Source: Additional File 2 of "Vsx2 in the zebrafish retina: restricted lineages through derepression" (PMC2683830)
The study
The authors use transgenic zebrafish and time-lapse imaging to follow retinal progenitor cells in living embryos. They ask how expression of two related homeobox transcription factors, Vsx2 and Vsx1, both linked to bipolar cells (a class of retinal interneuron), relates to what the progenitors become.

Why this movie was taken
Cells from double transgenic Tg(vsx1:GFP; vsx2:dsRed) embryos were transplanted into unlabelled wild-type hosts, so that individual cell shapes can be seen in the developing retina. Green is GFP driven by vsx1 regulatory regions; red is DsRed driven by vsx2 regulatory regions. Both proteins are cytoplasmic. Red can bleach during imaging, so red brightness needs care. Single view; the opening frame labels the colours and outlines the lens (dashed line, lower left). The apical side of the retina faces away from the lens. In general, the paper's live movies are projections of confocal stacks about 40 µm thick, taken every 5–10 min; this file's exact interval, start age and scale are not given.

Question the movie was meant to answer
How do green and red signal, cell division, shape and position change over time in individual transplanted cells?

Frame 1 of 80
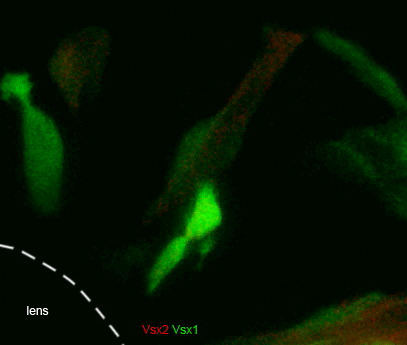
The retina here is still a neuroepithelium, in which progenitors stretch from the apical surface, away from the lens, toward the basal side facing it. In such epithelia, nuclei move along this axis through the cell cycle and cells usually round up to divide at the apical surface, though some committed precursors divide elsewhere. Because the hosts are unlabelled, each transplanted cell's shape can be followed, asking whether reporter changes precede, accompany or follow its divisions. Vsx2 is known to mark retinal progenitors broadly, while Vsx1 rises in cells heading toward bipolar fate. GFP and DsRed are stable cytoplasmic proteins, so they report promoter history with a lag.

At the start, the transplanted cells are already in different states. The central spindle-shaped cell keeps a long process reaching apically to a widened end, and a basal process tapering toward the lens, as a progenitor would. It carries weak vsx2:DsRed along its length and faint vsx1:GFP around its swollen body, which probably holds the nucleus; two overlapping cells in the projection could give the same mix. Cells nearer the lens show much stronger vsx1:GFP and little DsRed, suggesting more vsx1 promoter activity, but their fates cannot be read yet. No cell is visibly dividing.

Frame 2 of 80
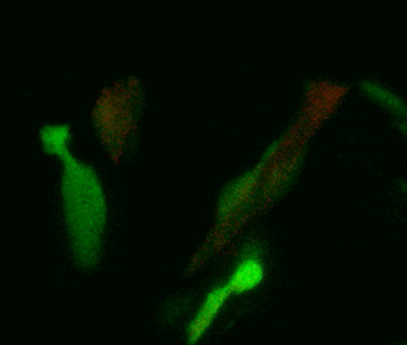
The transplanted cells shift together, keeping their spacing, so this is drift of the embryo or view rather than migration. The real change is in the strongly vsx1:GFP-positive cell near the lens: its angular body becomes compact and rounder, its apical taper shrinks to a faint haze, and its small side projection is nearly lost, while the thin neck and basal process persist. The cell is probably remodelling its cortex and withdrawing protrusions. Rounding could precede division, but one step cannot separate that from a turn or change in depth, and no daughters are visible. The neck could also join two overlapping cells.

The central profile now looks more like overlapping cells than the single spindle I favoured earlier: a GFP-bearing swelling with its own thin apical process lies alongside a vsx2:DsRed-bearing column. The column's slightly stronger DsRed is too small a change to imply promoter activation. The GFP-positive cell to its left is essentially unchanged.

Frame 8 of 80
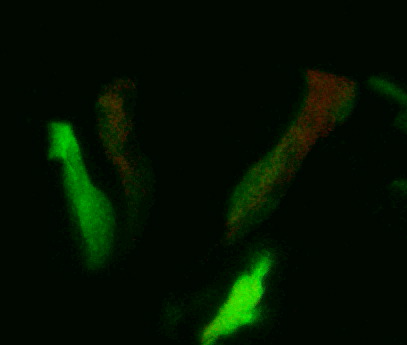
The progenitor-like cells are shifting their cell bodies along the apical–basal axis in opposite directions, as in interkinetic nuclear migration, though the nuclei are unlabelled. In the central group, a faint GFP-bearing swelling moves up the vsx2:DsRed column step by step to its widened apical end, while the basal tip withdraws from the lens side. That cell could be approaching an apical division, but it has not clearly rounded. The dim DsRed-bearing profile to its left does the reverse: its compact apical body thins and a faint swelling appears farther basally, although overlapping cells remain possible.

The strongly vsx1:GFP-positive cell near the lens did not divide, so its earlier rounding was probably not mitotic. Its bulb merged basally through the thickening neck, then a thin apical process and a changing side projection appeared. This suggests cytoplasm, perhaps with the nucleus, moving toward the lens. The left GFP-positive cell's narrow neck also broadens while its body stays basal.

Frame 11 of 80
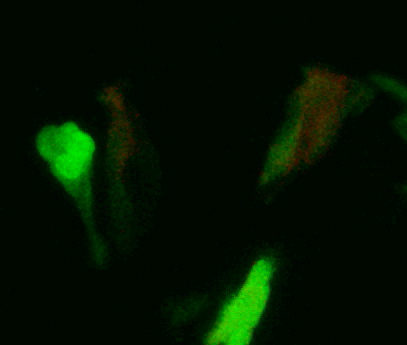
The strongly vsx1:GFP-positive cell on the left may be entering division. Its body rises, then within one frame becomes a wide, lobed mass on a thinning basal process. This fits pre-mitotic rounding that retains a basal process, but the lobes could be daughters, cortical blebs or an overlapping cell: a brighter body already lay inside a dimmer column two frames before. Its brighter GFP may largely reflect cytoplasm gathering into a thicker body, so it need not mean promoter activation.

In the central group, the GFP-bearing swelling that had just reached the apical end gives way to two rounded bulges, one on each side of the vsx2:DsRed-rich column, as the movie's arrow appears. Two daughters of a division along the apical surface would look like this, but no furrow is caught and they could be neighbours. The bulge at the arrow flattens back into the group and the other stays. A brighter GFP-bearing body remains basal to them.

The dim DsRed-bearing cell continues basally, leaving a thinner apical process. Near the lens, the GFP-positive cell thickens apically again, weakening my idea of sustained movement toward the lens.

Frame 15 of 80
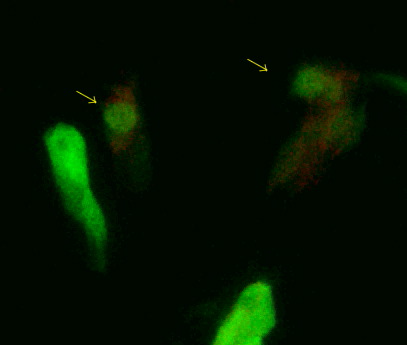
Two weakly vsx1:GFP-positive cells are now probably entering apical mitosis almost together. In each, the GFP-bearing body lay basally, moves quickly toward the apical side, then rounds into a compact ball beside vsx2:DsRed-bearing material, at the arrows. In this same tissue, brief fast apical movements are known to precede mitosis, whereas the rest of nuclear movement is largely random (PMC2791877). Their clearer GFP may simply be cytoplasm gathered into a thicker body, and neither ball has split. The DsRed around them may belong to overlapping neighbours, so co-expression within one cell is not certain. The left profile I followed basally is thus probably several cells, not one.

The strongly GFP-positive cell may have divided: its mass briefly became more deeply lobed, then smoothed and elongated basally along a thickening process. A twisted boundary within it suggests two overlapping bodies, but two were already discernible before the lobing and nothing has separated, so transient blebbing without division fits equally.

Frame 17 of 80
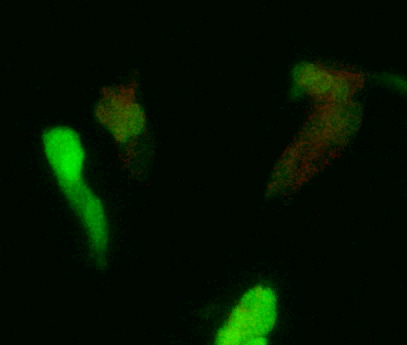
The weakly vsx1:GFP-positive cell beside the strongly GFP-positive one has very probably divided. Its single round body gives way within one frame to two rounded lobes with a basal cleft between them, lying side by side, as expected if the spindle lay roughly parallel to the apical surface. The lobes then press together and taper basally, as daughters relaxing from mitotic rounding would. GFP and some vsx2:DsRed appear across both, so the daughters probably inherited both proteins from a co-expressing mother, though an overlapping DsRed cell could contribute.

In the central group, the other rounded cell resolves into adjoining lobes along the apical side, suggesting a near-simultaneous division, less certain because neighbours overlap.

The strongly GFP-positive pair shows no new split, but a bright apical body and dimmer basal swelling become more distinct across a narrowing waist. This strengthens the case for two cells, perhaps daughters moving apart along the apical–basal axis, though one reshaping cell remains possible.

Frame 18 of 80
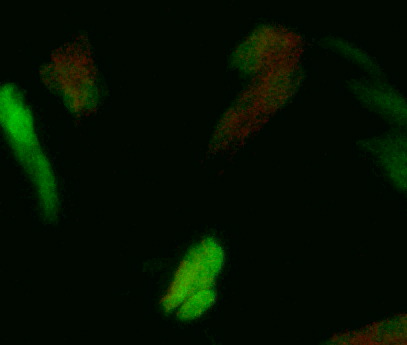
The recently divided weakly vsx1:GFP-positive cells are probably leaving mitotic shape and re-extending along the apical–basal axis. Beside the strongly GFP-positive pair, the two rounded lobes lose their crisp outline and one reaches farther basally. In the central group, the paired lobes flatten together while their free side also lengthens basally, which supports the division there, though overlap still hides individual daughters.

The strongly GFP-positive profile also slims apically, its brightest cytoplasm lies more basally, and its waist softens. This probably reflects continued elongation, and it weakens my reading of two daughters moving apart, although the field edge clips its side.

The whole field was re-centred, so the common shift and overall dimming are not biological. The new view shows that the lens-side "cell" is at least two GFP-positive bodies separated by a cleft. Part of the smaller one was already visible, so they could be sisters or neighbours, and no division was seen here. Several weaker GFP-positive cells also enter view.

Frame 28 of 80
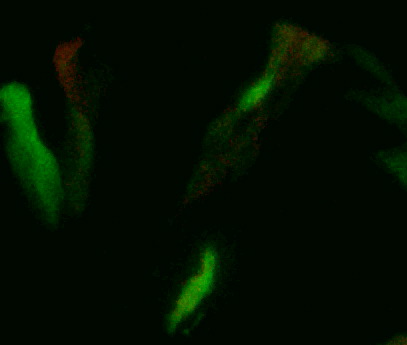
The probable daughters of the recent apical divisions are returning to an elongated neuroepithelial form. Beside the strongly vsx1:GFP-positive profile, weakly GFP-bearing swellings pull out through a thin neck and descend basally, while a vsx2:DsRed-rich body stays apical. That body is probably largely a neighbouring cell, which weakens my claim that both daughters inherited both proteins. The strongly GFP-positive profile also broadens basally beneath an apical knob, as cytoplasm or a second cell descends.

In the central group, the apical GFP-bearing lobe stretches down one flank, and a compact GFP-rich body appears at its basal end around frame 24. It could be a daughter, but overlap breaks the track. It then moves apically, and its peak GFP roughly doubles in four frames while its outline grows slightly. Compaction cannot explain that, so GFP accumulation from an active vsx1 promoter is the best reading, with a depth change still possible.

Near the lens, the larger GFP-positive cell thins to a neck, refills as an apical bulb, then spreads basally, so its body shifts back and forth. Its smaller neighbour shrinks to faint curved remnants, probably by leaving the imaged volume, though cell death cannot be excluded.

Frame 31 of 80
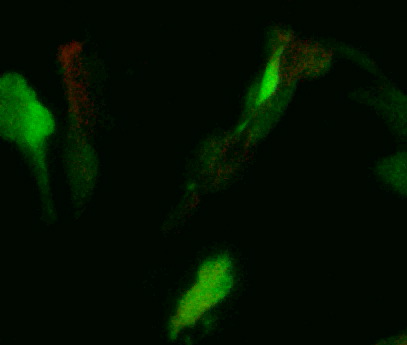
The strongly vsx1:GFP-positive profile reverses its basal spread: over three frames cytoplasm, perhaps carrying a nucleus, flows up a thinning basal process in separate bulges and gathers into a broad, lobed apical mass. Because this nearly repeats the shape I read as pre-mitotic, a division there becomes less likely; two overlapping cells or repeated reshaping fit as well, and no cleavage is visible now.

In the central group, the compact GFP-rich body proves to be a slender bipolar cell. It moves apically and draws out a thin process toward the apical surface, while bright specks basally may be beads along its other process. That continuity argues against a fragmenting, dying cell. Its peak GFP climbs by about half again in three frames without its body shrinking, which supports continued vsx1 reporter accumulation rather than compaction. Weakly GFP-bearing bodies form swellings basal to it, and a DsRed-bearing neighbour bulges apically without clear mitotic rounding.

The weak GFP swelling beside the left profile settles basally as DsRed stays mainly apical, consistent with separate cells. The lens-side cell refills apically again.

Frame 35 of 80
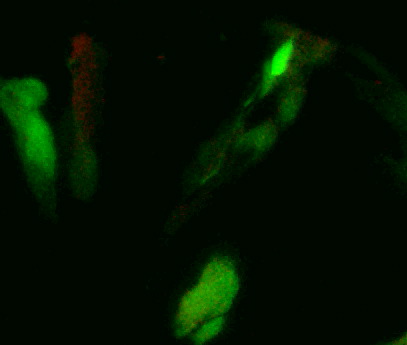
The weakly vsx1:GFP-positive progenitors in the central group are sending cytoplasm, probably with nuclei, basally. The apical bulge briefly narrows to a rounded knob, then a GFP-bearing swelling slides down step by step into a separate oval body, while most vsx2:DsRed stays in an apical wedge. A second swelling becomes distinct farther basally. They could be sisters, but I see no cleavage. The brighter slender cell moves the opposite way: its body shortens and climbs almost to the apical surface, trailing a thin basal process. This may be a pre-mitotic approach, but it remains spindle-shaped rather than rounded.

The strongly GFP-positive profile again pours basally, leaving a rounded apical knob. A transient V-shaped apical cleft favours two overlapping cells, without proving division.

Near the lens, the smaller GFP-positive cell reappears intact behind a sharp cleft, so its earlier shrinkage was probably movement out of the imaged volume, not death. Its larger neighbour broadens without dividing.

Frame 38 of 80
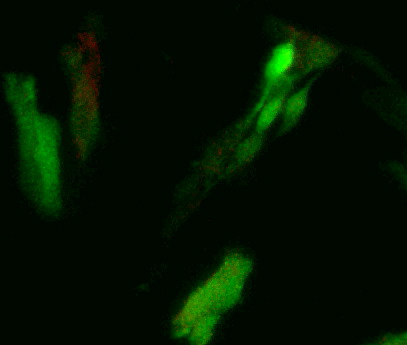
The weakly vsx1:GFP-positive central cells are resolving into at least three neuroepithelial-like spindles. Their cytoplasm first stretches into a basal streak, then gathers into distinct bodies. By the end, one draws out a fine process toward the apical vsx2:DsRed wedge. Only two swellings were clear before, but none rounds or cleaves, so the third probably emerged from overlap rather than division.

The bright slender cell stops climbing and swells into a plump oval just below the apical surface, keeping a basal process. This strengthens the pre-mitotic reading, but a dimmer GFP-positive cell appears against its side, then overlaps it, adding to its apparent girth.

The weak GFP swelling on the left reverses: its basal end withdraws and GFP spreads upward beside DsRed, so it had not settled basally. The strongly GFP-positive profile now shows a lengthwise boundary between two columns, favouring two adjacent cells of unknown lineage. The larger lens-side cell extends apically without dividing.

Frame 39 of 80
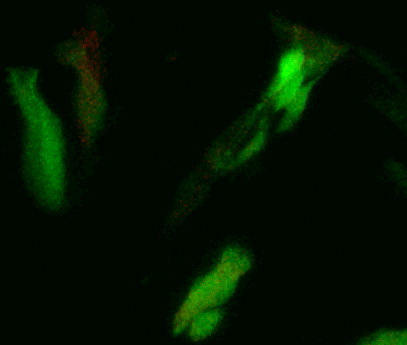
The middle weakly vsx1:GFP-positive spindle in the central group has probably surged apically in a single frame. Its body leaves a dark gap where it lay and now presses against the bright cell's basal side and the neighbouring spindle. A jump this large resembles the rapid apical migration known for G2 progenitors, but the cell has not rounded. The spindle below it does not follow: it narrows into a curved, sharper body and stays basal, so these cells move independently.

The bright cell loses its plump oval outline and blends basally with the arriving cell, without cleaving. This weakens my pre-mitotic reading, and the wider bright area probably reflects overlap rather than new GFP.

The strongly GFP-positive profile on the left smooths into one tapering body as its lengthwise boundary fades, so two cells are less certain, though its apical notch persists. Beside it, a GFP-bearing apical bulge becomes more distinct next to the vsx2:DsRed-rich cell. Near the lens, a sharper cleft confirms two separate cells.

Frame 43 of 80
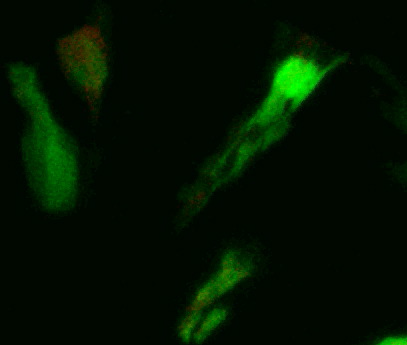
The bright vsx1:GFP-positive central cell may be rounding for mitosis just below the apical surface, or simply overlapping its neighbours. The bright area fills out step by step into a large ball, still carrying a broad basal extension, beneath a dim cap with faint vsx2:DsRed. GFP is close to saturation there, which hides inner borders, and a neighbour's GFP-bearing apical process thickens against the ball. No cleavage is visible. If it divides here, strong vsx1 reporter expression precedes a division slightly away from the apical surface.

The middle spindle did not keep surging apically as I suggested: its oval body stays basal to the ball, then settles farther basally on a thin neck.

On the left, a weakly GFP-bearing body rounds into a distinct apical ball beside the DsRed-rich cell, as one did before the division there, then loses its outline within two frames. A second apical division is possible, though no paired lobes show. The basal swelling joins it in one plump teardrop. Both reporters rise by about a third, so this is not yet selective vsx1 activation. The strongly GFP-positive profile pours basally, and its lengthwise boundary returns, again favouring two cells. Both lens-side cells thin together, so a depth shift is likely.

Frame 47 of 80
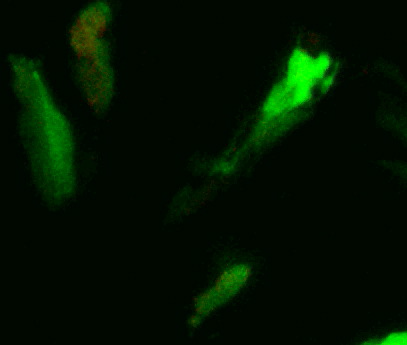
The bright vsx1:GFP-positive cell has left its rounded shape. The ball elongates, then forks basally into a dimmer arm and a brighter stub with a dark gap between them. An apical notch follows while the gap closes. Daughters re-extending after a division would fit, but no furrow crosses the ball and no body separates. The arms may instead be this cell and the neighbour already pressed against it, so division is possible, not shown. Below, the weak spindles merge into one body, and fine strands begin to converge on one bright spot that lies well short of the group's faint basal end.

On the left, the vsx2:DsRed-bearing group again shows a round GFP ball near its apical end, at frame 44, then lengthens, rises and gains a waist between an upper and a lower lobe. This could be a division or two cells sliding past each other. Its total GFP climbs by about 40% while its DsRed and the neighbouring strongly GFP-positive profile stay level, so vsx1 reporter is probably accumulating selectively. That profile separates into brighter and dimmer columns, strengthening the two-cell reading.

Near the lens, the two bodies briefly join basally in a U, which weakens my claim that they are separate cells. The smaller then fades, probably leaving the imaged depth.

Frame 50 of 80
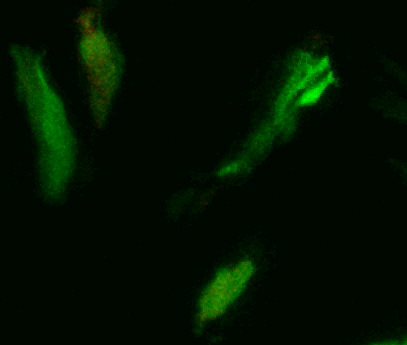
The bright vsx1:GFP-positive group is resolving into at least two separate cells. Its lobed mass first fuses into an apical wedge, then opens around a dark gap, perhaps an unlabelled host cell, with the arms still joined at both ends. One step later a small, bright spindle lies free near the apical side beside a dimmer, streaked column reaching basally. Daughters re-elongating after division remain possible, but neighbours sliding apart fit equally. The abrupt GFP loss is probably thinning or movement out of the imaged depth: stable GFP would not vanish this quickly after promoter shutdown.

Where the fine strands converge, a bright swelling now stands out about two-thirds of the way from the group's apical end to its faint basal tip. Dim cell profiles lie basal to it, so it is not at the basal surface. It is probably an axon terminal forming along a retained basal process.

On the left, my two-cell reading of the vsx2:DsRed-bearing profile weakens. Its waist disappears and GFP and DsRed intermingle in a plump body, with a rounder GFP-rich core, beneath a narrowing apical neck. The lens-side profile fills into an oval with both reporters strengthening together, suggesting compaction or a depth change. The strongly GFP-positive profile barely changes.

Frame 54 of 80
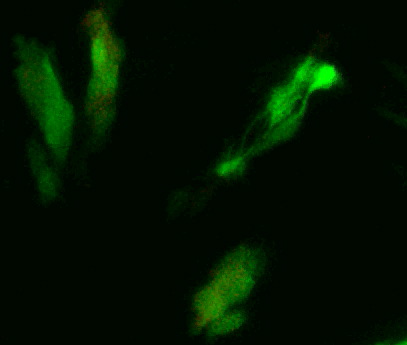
The central vsx1:GFP-positive group is now resolving into at least three elongated cells whose basal processes end together at one depth. A middle body slides basally from the apical cluster, trailing fine processes, while a dimmer spindle below it keeps a thin apical strand. Their processes converge on the bright swelling, which lies about two-thirds of the way down the group with dim profiles still basal to it. That position fits bipolar axons gathering in the nascent inner plexiform layer better than endfeet on the basal surface. In other zebrafish work, vsx1:GFP-labelled bipolar cells first reach the basal surface, then withdraw the distal process and branch in this layer (PMC3607253). The return of GFP along the column supports thinning or a depth change, rather than promoter shutdown, behind the earlier loss. The brightest cell stays apical and changes from an angular spindle into a compact teardrop, perhaps rounding for mitosis, but it has not cleaved.

On the left, the strongly GFP-positive profile narrows basally and a smaller body becomes distinct, strongly favouring two cells. The vsx2:DsRed-bearing profile beside it lengthens basally as a GFP-rich strip emerges within it. Its total GFP rises by over 40% while its DsRed does not, so a vsx1-active cell is probably building up reporter there.

Near the lens, the larger cell broadens apically and the smaller reappears behind a cleft, restoring the separate-cell reading.

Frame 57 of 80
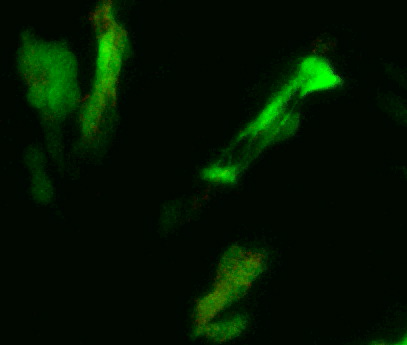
The cells of both vsx2:DsRed-bearing groups are taking on features of bipolar neurons. In the central group, the brightest cell broadens into an angular wedge just below a dim apical cap, so my mitotic-rounding reading of its teardrop fails. The middle body stretches into a slender streak joined to it. The swelling brightens and roughly doubles in width, spreading sideways at one depth beneath fine converging strands. This is how bipolar axons entering the inner plexiform layer would look, though no synaptic marker shows it.

Beside the strongly GFP-positive profile, a GFP-rich strip slides basally past a dimmer, vsx2:DsRed-speckled body, favouring two cells. The group's total GFP rises by another 45% while its DsRed and the neighbour stay nearly level. A depth change or gain would have altered these too, so this is probably real vsx1 reporter accumulation.

One strongly vsx1:GFP-positive cell on the left is going through vigorous cortical contraction, perhaps a division. Its body climbs in one frame, then abruptly throws out several rounded lobes. A frame later these smooth into a broad, still lobed mass above a thin basal process. Late mitosis can look like this, and the quick smoothing argues against cell death, but no furrow or separate daughters are visible, and similar lobing earlier ended without a clear split. The lens-side cleft widens without division.

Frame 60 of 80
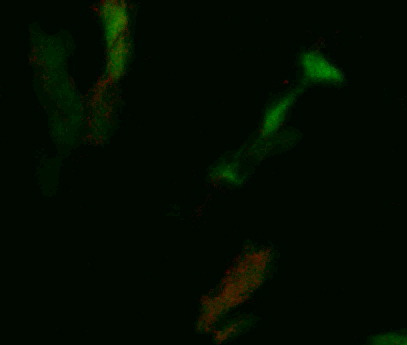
The central vsx1:GFP-positive group keeps its cells linked along the apical–basal axis while their bodies separate. The middle cell's slender streak gathers into a spindle on a thin apical neck, beneath a wedge that spreads a side arm parallel to the apical surface. Fine strands still run to the flattened swelling, which keeps its depth with dim profiles basal to it. A body with a spreading apical side and a thin process ending in one layer fits young bipolar cells, although dendrites and terminals cannot be told apart from glial or progenitor processes here. Nothing rounds or cleaves.

On the left, the blebbing cell first shows two large lobes with a deep side cleft. It then stretches basally, with small knobs apically and one apparently free, and finally smooths into a long column. Late division is possible, but no two daughters resolve, so vigorous cortical contraction fits equally. Beside it, a GFP-rich oval, still brightening up to frame 59, climbs apically past an oblique boundary, leaving a dimmer vsx2:DsRed-speckled body basally, which strongly supports several overlapping cells.

GFP finally drops in every cell at once while DsRed stays level, so changed imaging, not vsx1 shutdown, explains the lens-side cell's apparent shift toward DsRed.

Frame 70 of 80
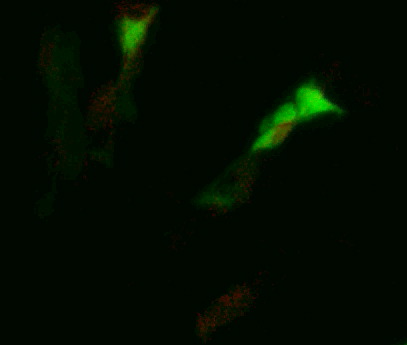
The central group resolves into a tight stack of at least three cells, and vsx2:DsRed begins to build up within it. A streak of DsRed becomes visible between the GFP-rich bodies after frame 60 and condenses into a compact patch whose peak roughly doubles by frame 70. GFP in the group is almost level over this time, and DsRed in the lens-side cell fades, so neither bleed-through nor a general gain in signal explains it. It may be renewed vsx2 expression, known from other zebrafish retinas in a subset of bipolar cells, or a DsRed-bearing neighbour moving into depth. The one-step GFP rise just before coincides with a shift of the whole view, so refocusing probably caused it.

The thin neck below the apical wedge first fills in, then a cleft reappears. The wedge's side arm swells into a knob and then tapers to a point. None of these cells rounds fully or cleaves, so sisterhood is unproven.

On the left, the GFP-rich cell gathers into a compact apical body drawn to an apical point, and keeps brightening while its neighbours dim. A thin basal process runs toward a faint small ending, as in a young bipolar cell, and the DsRed-speckled body stays basal. The lens-side cell thins and dims and its small neighbour disappears, probably partly through drift out of view.

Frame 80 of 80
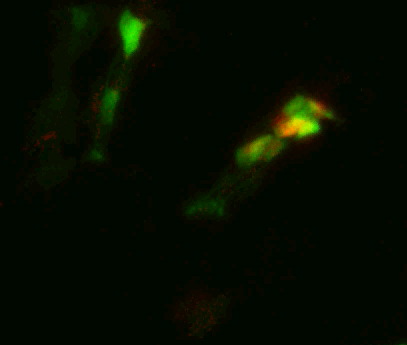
The central cells are re-sorting along the apical–basal axis, and at least one vsx2:DsRed-rich cell now stands out among vsx1:GFP-positive neighbours. Its DsRed was already building up slowly, then jumps more than fivefold in one frame at 73. The jump cannot be expression at that speed: the whole picture also changes there, and peak DsRed on the left and near the lens does not rise, so refocusing, changed acquisition or a pause in filming is likely. Within the steady frames that follow, the DsRed-rich body gathers apically from an elongated streak into a rounded mass without clear cleavage. Its GFP overlap suggests co-expression, but neighbours could contribute.

I treated the apical wedge as one cell, but it opens into two GFP-bearing lobes with a deepening cleft. They could be daughters, but no rounding precedes the split, so overlapping cells fit equally. Basally, two bodies lie side by side above strands reaching the flattened swelling, which persists.

On the left, the bright apical cell keeps thin processes running down to a small swelling of their own, much as in the central group, while a second GFP-bearing spindle becomes distinct between them. Compact bodies, thin processes and endings short of the basal surface make bipolar differentiation probable in both groups. The lens-side cell's dimming cannot be read as reporter shutdown.

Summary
Retinal progenitors span the epithelium and move their cell bodies along its apical–basal axis, while GFP and DsRed report vsx1 and vsx2 promoter history with a lag. At frame 1, two DsRed-bearing groups carry weak GFP, while other cells are already strongly GFP-positive. In both DsRed-bearing groups, a GFP-bearing body moves apically and rounds by frame 15. By frame 17, one has very probably divided; the other probably has. The lobes then elongate basally.

vsx1:GFP then rises in both groups, at different times. In the central group a compact cell's peak GFP climbs about fourfold between frames 24 and 35 without its body shrinking. In the left group total GFP rises about sixfold between frames 30 and 59, while its DsRed and the neighbouring bright column change little. From about frame 48 the central cells' fine strands end in a swelling two-thirds of the way to the basal side, which widens at that depth. By frame 80 the left group also has a compact apical body and a thin process with a small ending. Both look like young bipolar cells. The initially bright cells dim mainly in one step at frame 60, an imaging change. At the 5–15 min per frame used across the paper's movies, 80 frames span about 7–20 hours, not counting possible pauses.

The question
The movie largely answers this. Weakly GFP-positive cells within DsRed-bearing groups move apically, round, very probably divide and re-elongate (frames 11–28). Stronger vsx1:GFP builds up afterward, with controls in the same frames arguing against compaction, gain or depth, and processes ending in one layer follow. This fits vsx1 activity rising in the descendants of an apical division, but faint GFP was present at frame 1 and lineage breaks where cells overlap. Further rounding on the left (frames 40–50) and in the bright central cell (frame 43) could be later divisions, not shown. DsRed loss cannot be read as vsx2 shutdown because bleaching is possible. DsRed builds up again in the central group from frame 61; its fivefold jump at frame 73 is an imaging change. The paper's double-reporter movie of a whole retina shows the same two things: DsRed returning gradually within the vsx1:GFP layer, and a separate one-frame step.

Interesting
1. Two groups that divide almost together (frames 15–17) raise vsx1:GFP at different times, about 8 frames later in one and more than 20 in the other, which shows rounded cells again at frames 40–50. The late group may pass through another division before vsx1 rises strongly, so the switch would follow the last division rather than elapsed time. Confidence is low with two groups. Many clones with a histone reporter, aligned to the final division, would test it.

2. Strongly GFP-positive profiles on the left shift back and forth and throw out rounded lobes repeatedly (frames 11–12, 30–31 and 56–59) without a clear split. Back-and-forth movement is normal, since nuclear movement in zebrafish retinal progenitors is largely random outside mitosis (PMC2791877), but the lobes suggest bursts of cortical contraction. Confidence is moderate for the lobes, low for their cause. Labelled nuclei with a myosin reporter and inhibition would test this.

3. The swelling forms where several strands meet and widens sideways while dim profiles remain basal to it (frames 48–59). It is probably bipolar axons entering the nascent inner plexiform layer; vsx1:GFP-labelled bipolar cells elsewhere withdraw their distal basal process and branch there (PMC3607253). Confidence is moderate. A neuropil or synaptic marker in the same clones would settle it.

